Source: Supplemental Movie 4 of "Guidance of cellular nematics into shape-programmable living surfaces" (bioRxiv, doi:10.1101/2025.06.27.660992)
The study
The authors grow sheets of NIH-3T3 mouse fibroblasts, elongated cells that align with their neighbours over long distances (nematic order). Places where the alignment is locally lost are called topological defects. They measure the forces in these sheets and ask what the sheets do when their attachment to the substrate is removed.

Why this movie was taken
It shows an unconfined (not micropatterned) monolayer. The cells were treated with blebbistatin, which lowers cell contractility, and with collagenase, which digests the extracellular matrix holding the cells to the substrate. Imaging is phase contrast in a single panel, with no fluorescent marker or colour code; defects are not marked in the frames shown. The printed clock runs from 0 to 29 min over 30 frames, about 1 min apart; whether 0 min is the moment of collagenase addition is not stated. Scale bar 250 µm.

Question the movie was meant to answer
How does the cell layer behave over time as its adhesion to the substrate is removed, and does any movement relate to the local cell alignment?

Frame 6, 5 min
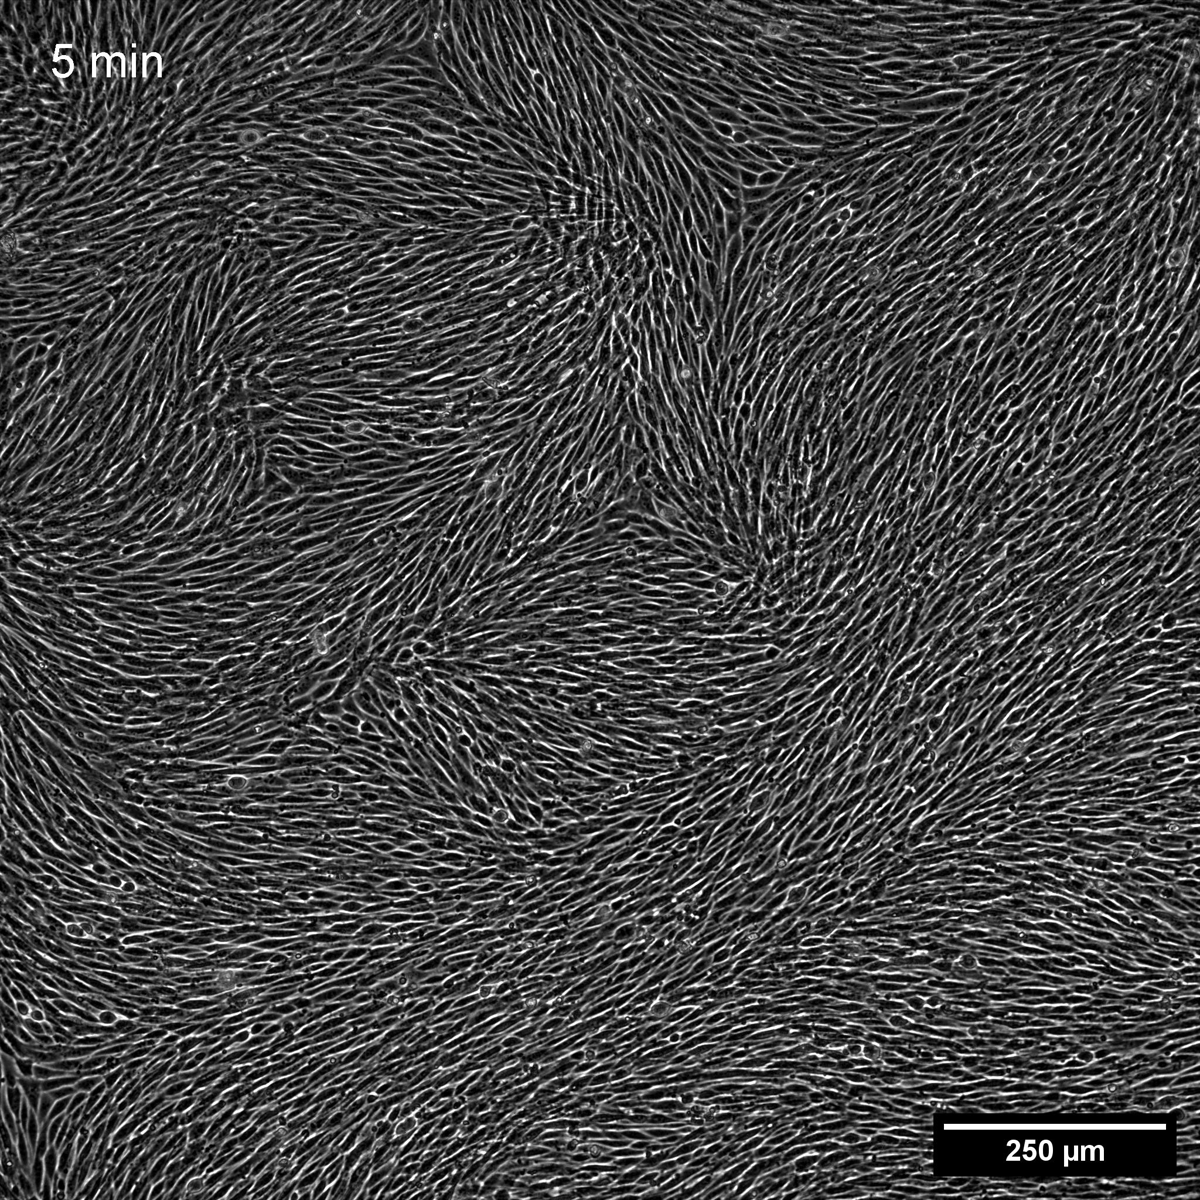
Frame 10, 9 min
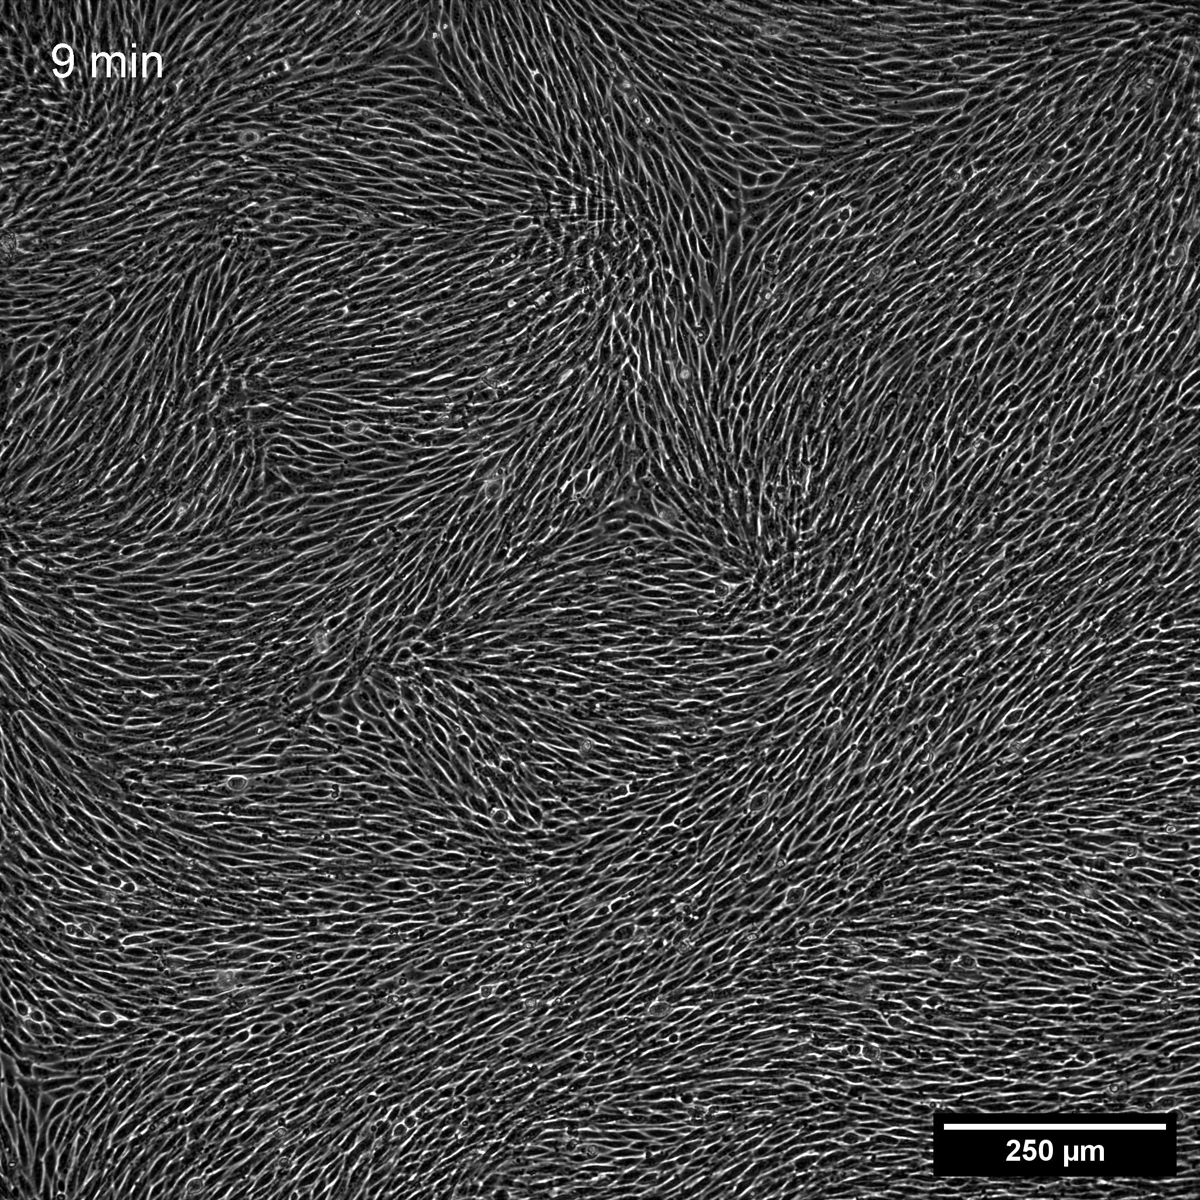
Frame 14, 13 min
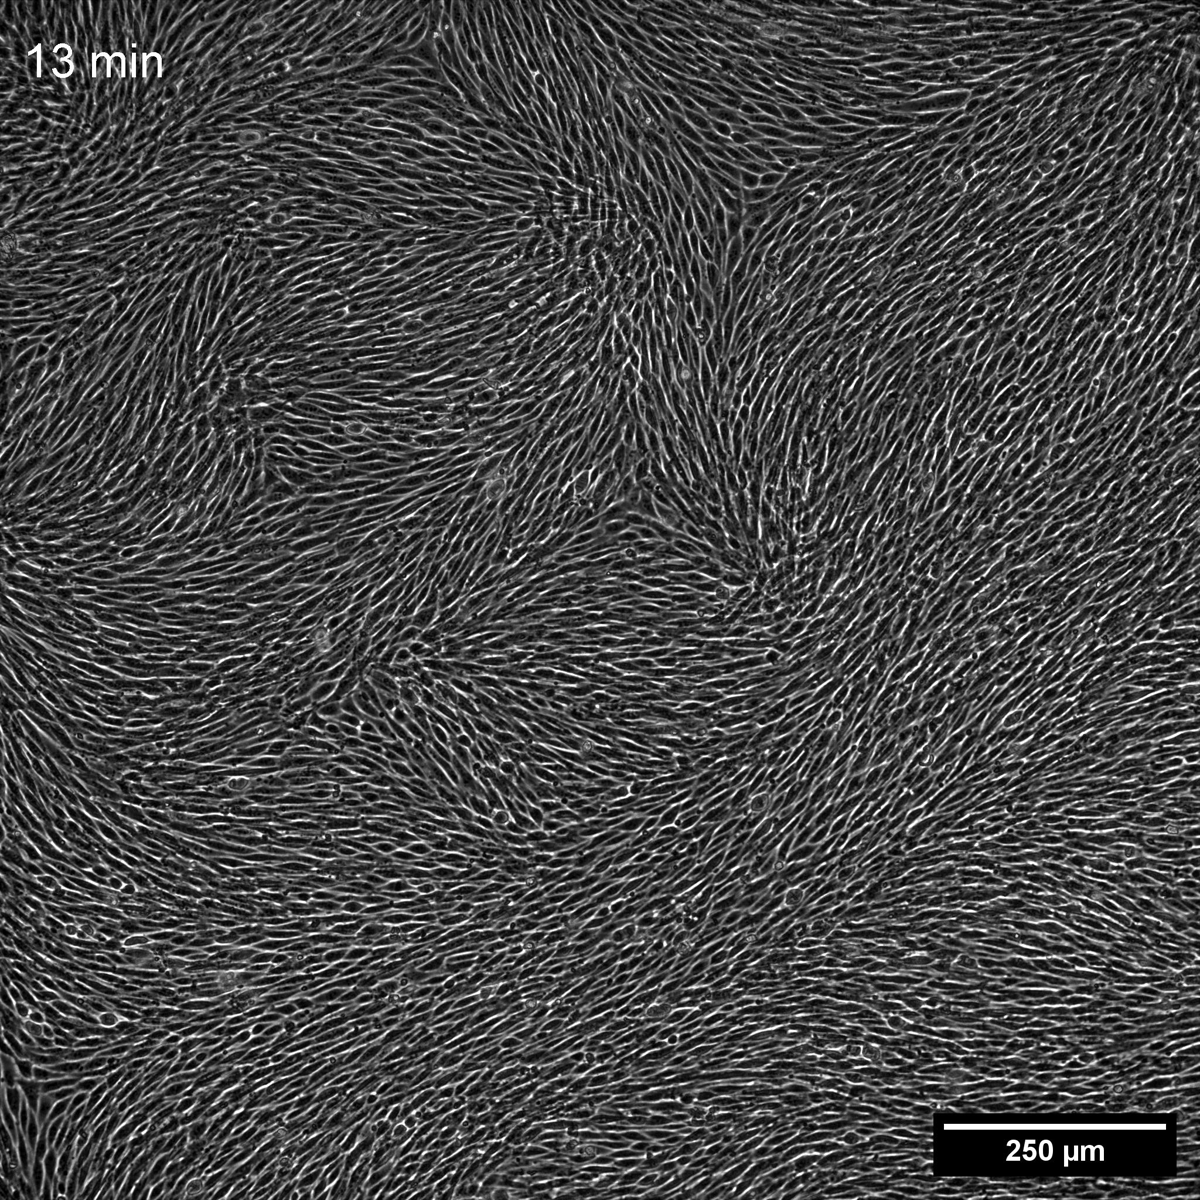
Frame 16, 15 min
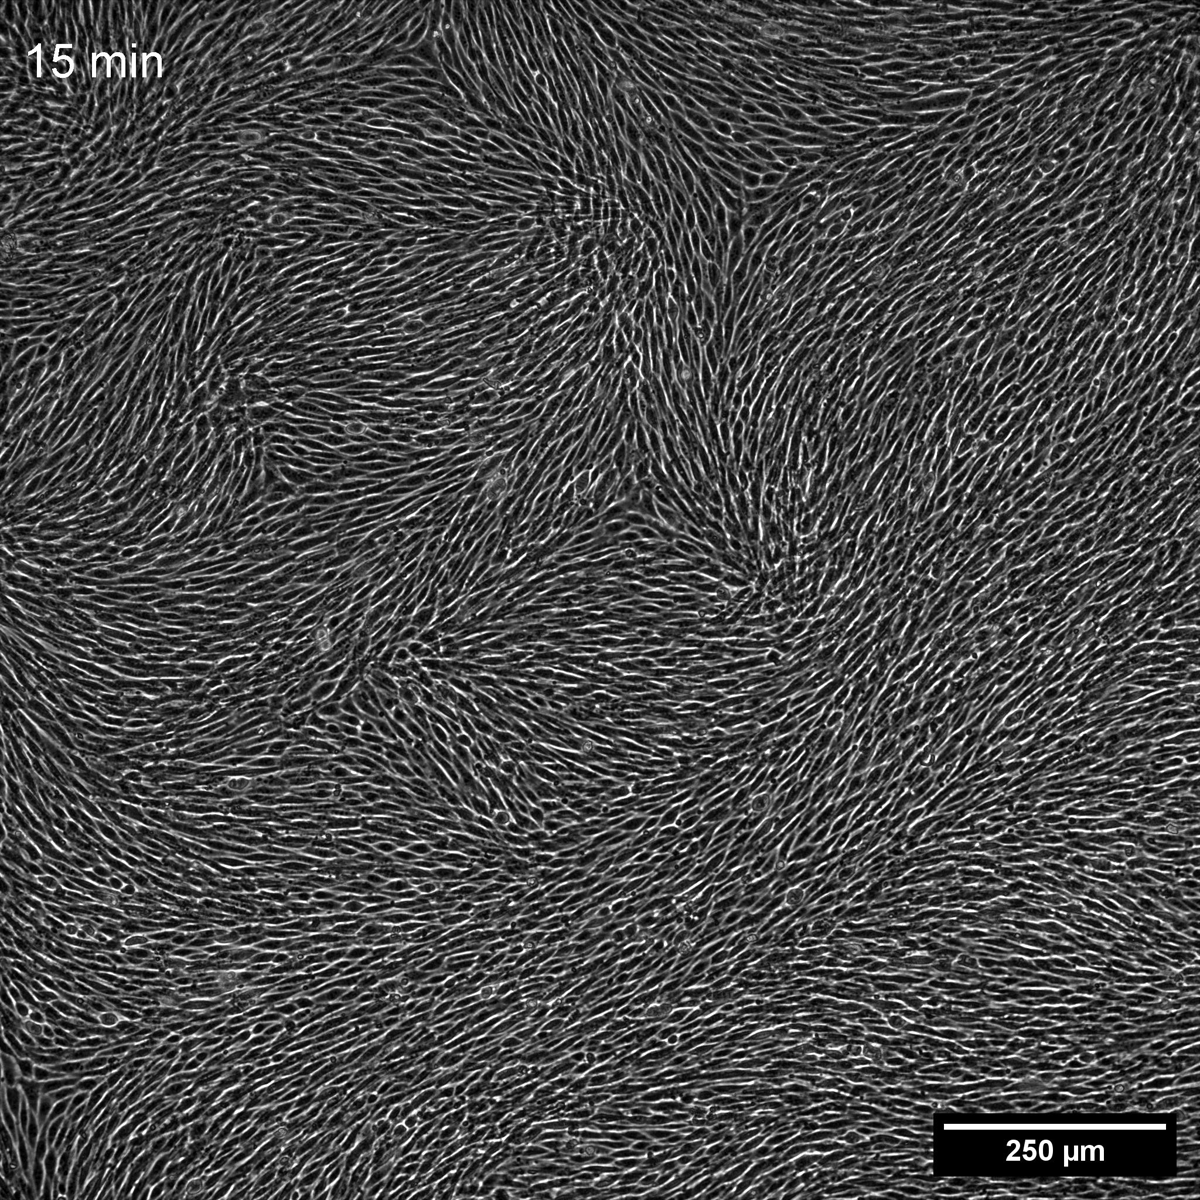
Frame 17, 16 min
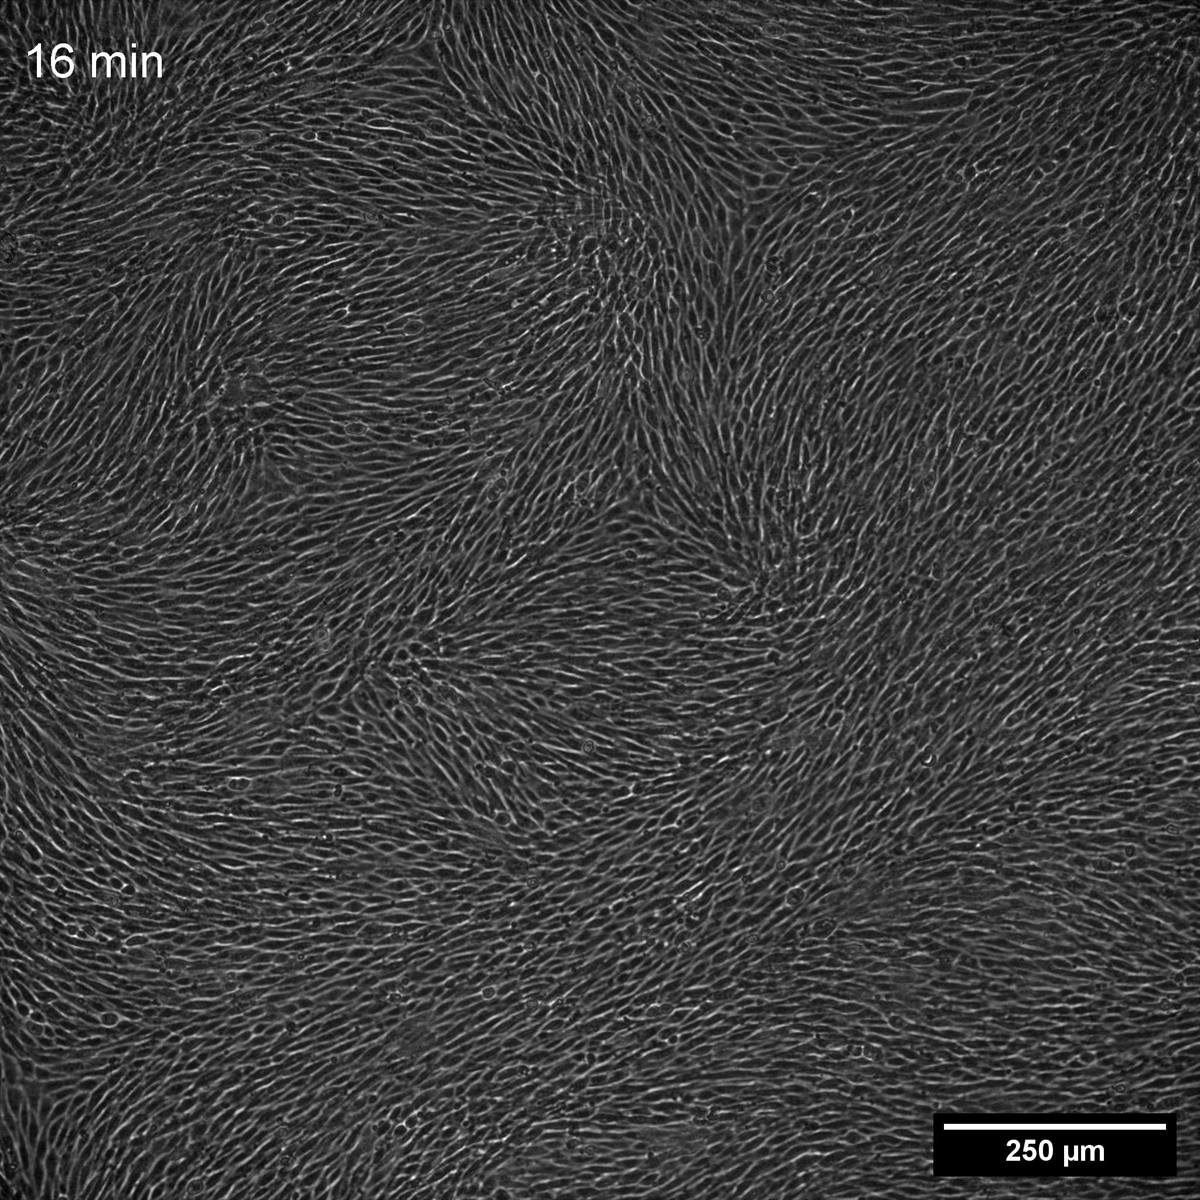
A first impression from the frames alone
The same defects move head-first while anchored, then tailward on release. The upper and central +1/2 heads creep head-first by about 5 µm up to 15 min. From 16 min they and the left-edge head retract tailward by tens of µm, each toward its own tail (values from the notes). The early creep fits a fall in directional tension while the matrix holds. The later retraction shows that the drugged cells still carried axial tension once anchorage failed. One sheet may therefore separate two mechanical quantities that are usually confounded: the tension lost to the drug and the tension still stored. Only three heads could be followed.

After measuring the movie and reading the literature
Cell swirls creep forward, then snap back
In one drugged fibroblast sheet, all three comet-shaped alignment defects that could be followed crept 3-5 µm head-first and then slid about 40-57 µm back toward their tails as the sheet came loose; the paper documents both motions separately, but a small head-first creep also appears in one sheet given collagenase without the contractility drug, so the drug alone may not explain it.

What cannot be tested comes first: S4 has no beads, no traction map and no stated drug times, so the cause of its early motion is not decidable from the movie.

A fibroblast sheet on a soft bed pulls the bed along its cells. At a comet-shaped +1/2 defect the pull runs head to tail (Fig. 1D). If the pull on the bed weakens while cells hold on, the bed springs back head-first; if they let go while still pulling, they slide tailward.

S4 shows both, in order, in 3 of 3 heads that could be followed: 3-4 µm head-first by 15 min, then a tailward run of about 40-57 µm by 21 min. The field agrees: r with the contractile-force direction is -0.71 early and +0.66 late; early and late oppose each other at -0.69. Of the fastest early windows 77% reverse. Drift or focus cannot give this, though contrast does drop at the switch.

Most of the meaning is published. Fig. S3 shows tissue and substrate moving head-first after blebbistatin, with traction falling to a non-zero plateau; Fig. 1G shows tailward retraction on detachment. Residual contractility is the paper's own conclusion. The late half of the reader's interpretation stands.

The early half, that creep measures tension lost to the drug, is insecure. S4's creep starts near zero and accelerates, while Fig. S3B's motion is fastest first. More directly, Movie S2, collagenase without stated blebbistatin, switches from tailward (+0.54) to head-first (about -0.5) before its large tears. I tested whether tears cause this: beyond 200 px from tears visible at frame 11 the switch remains (+0.66 to -0.60, 710 windows). Against it: the creep is small, 4 of 5 usable defects show it and only 1 of 2 far from tears, off-frame tears are possible, it is one sheet, and Movie S3 keeps moving for longer than Fig. S3B, which weakens the kinetic argument.

S11, treated with blebbistatin before detachment (Fig. 5B), also lengthens head-first by 11.6 µm and then contracts, with off-pattern debris nearly fixed. It repeats the sequence without identifying the cause.

So the early-to-late ratio should not be read as tension lost over tension stored: failing anchorage may contribute to the first and drag to the second (inference). What may be new is modest, given 40%: matrix digestion may itself cause a head-first recoil before release. The nearest known result is the source paper itself.

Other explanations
1. Blebbistatin tension loss alone (reader's and paper's reading), about 40%. For: S3 movie, r -0.5 to -0.8, about 1 µm/min sustained; Fig. S3. Against: S4 starts near zero and accelerates; S2 shows the sign without the drug. Rescued if the drug acted from about 5-8 min, which no passage read excludes.
2. Collagenase weakens anchorage, so traction on the bed falls and it recoils, about 50%. For: S2, S4 build-up. Against: S2 small, N = 1, no beads.
3. Tears unload the tails in S2. Visible tears are now tested: the switch persists beyond 100 and 200 px. Tears outside the frame or small detached patches are not excluded.
4. Drift, zoom or focus artefact. Rejected in S4 by the patterned reversal. In S11, 2 of 3 debris patches move <=0.1 px in x by frame 10 (third, +1.3 px, does not fit a zoom) while heads move -3.8 and +5.0 px.
5. Extensile-to-contractile switch of the cells, about 2%: tractions are contractile throughout (Fig. 1D).

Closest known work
Nearest: the source preprint 10.1101/2025.06.27.660992 (opened), which has head-first recoil after blebbistatin, tailward retraction on detachment, and residual contractility. Left as new: the sequence in one sheet, and a possible head-first phase due to matrix digestion.
PMC10019763 (passages opened): contractile C2C12 nematic, tail-first flow at +1/2 defects; low collagenase barely loosens layer 1 on glass; no recoil or reversal in passages read.
PMC13594122 (passages opened): tailward flow at +1/2 defects in myoblasts on PDMS; sustained blebbistatin alters order and stress; no detachment reversal in passages read.
PMC9929493 (not opened, abstract opening only): theory of defect propulsion.

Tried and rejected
Stage drift as the cause (removed; pattern stays). Visible tears as the cause of S2's switch (masked to 200 px; stays). Zoom or focus in S11. Automatic defects under S2's clock, scale bar and image edge (discarded). Long-lag direct matches in S3 beyond frame 15 lose the peak (r falls to -0.33); intervals used. S21 as an early-phase control (starts at retraction). Automatic scale-bar counts for S2 and S3 were wrong; S2 taken as 225 px per 250 µm (about 5% uncertain), S3 as 153 px per 100 µm. Not run: defect-averaged velocity over many S4-type sheets, bead traction, dose series (no data).

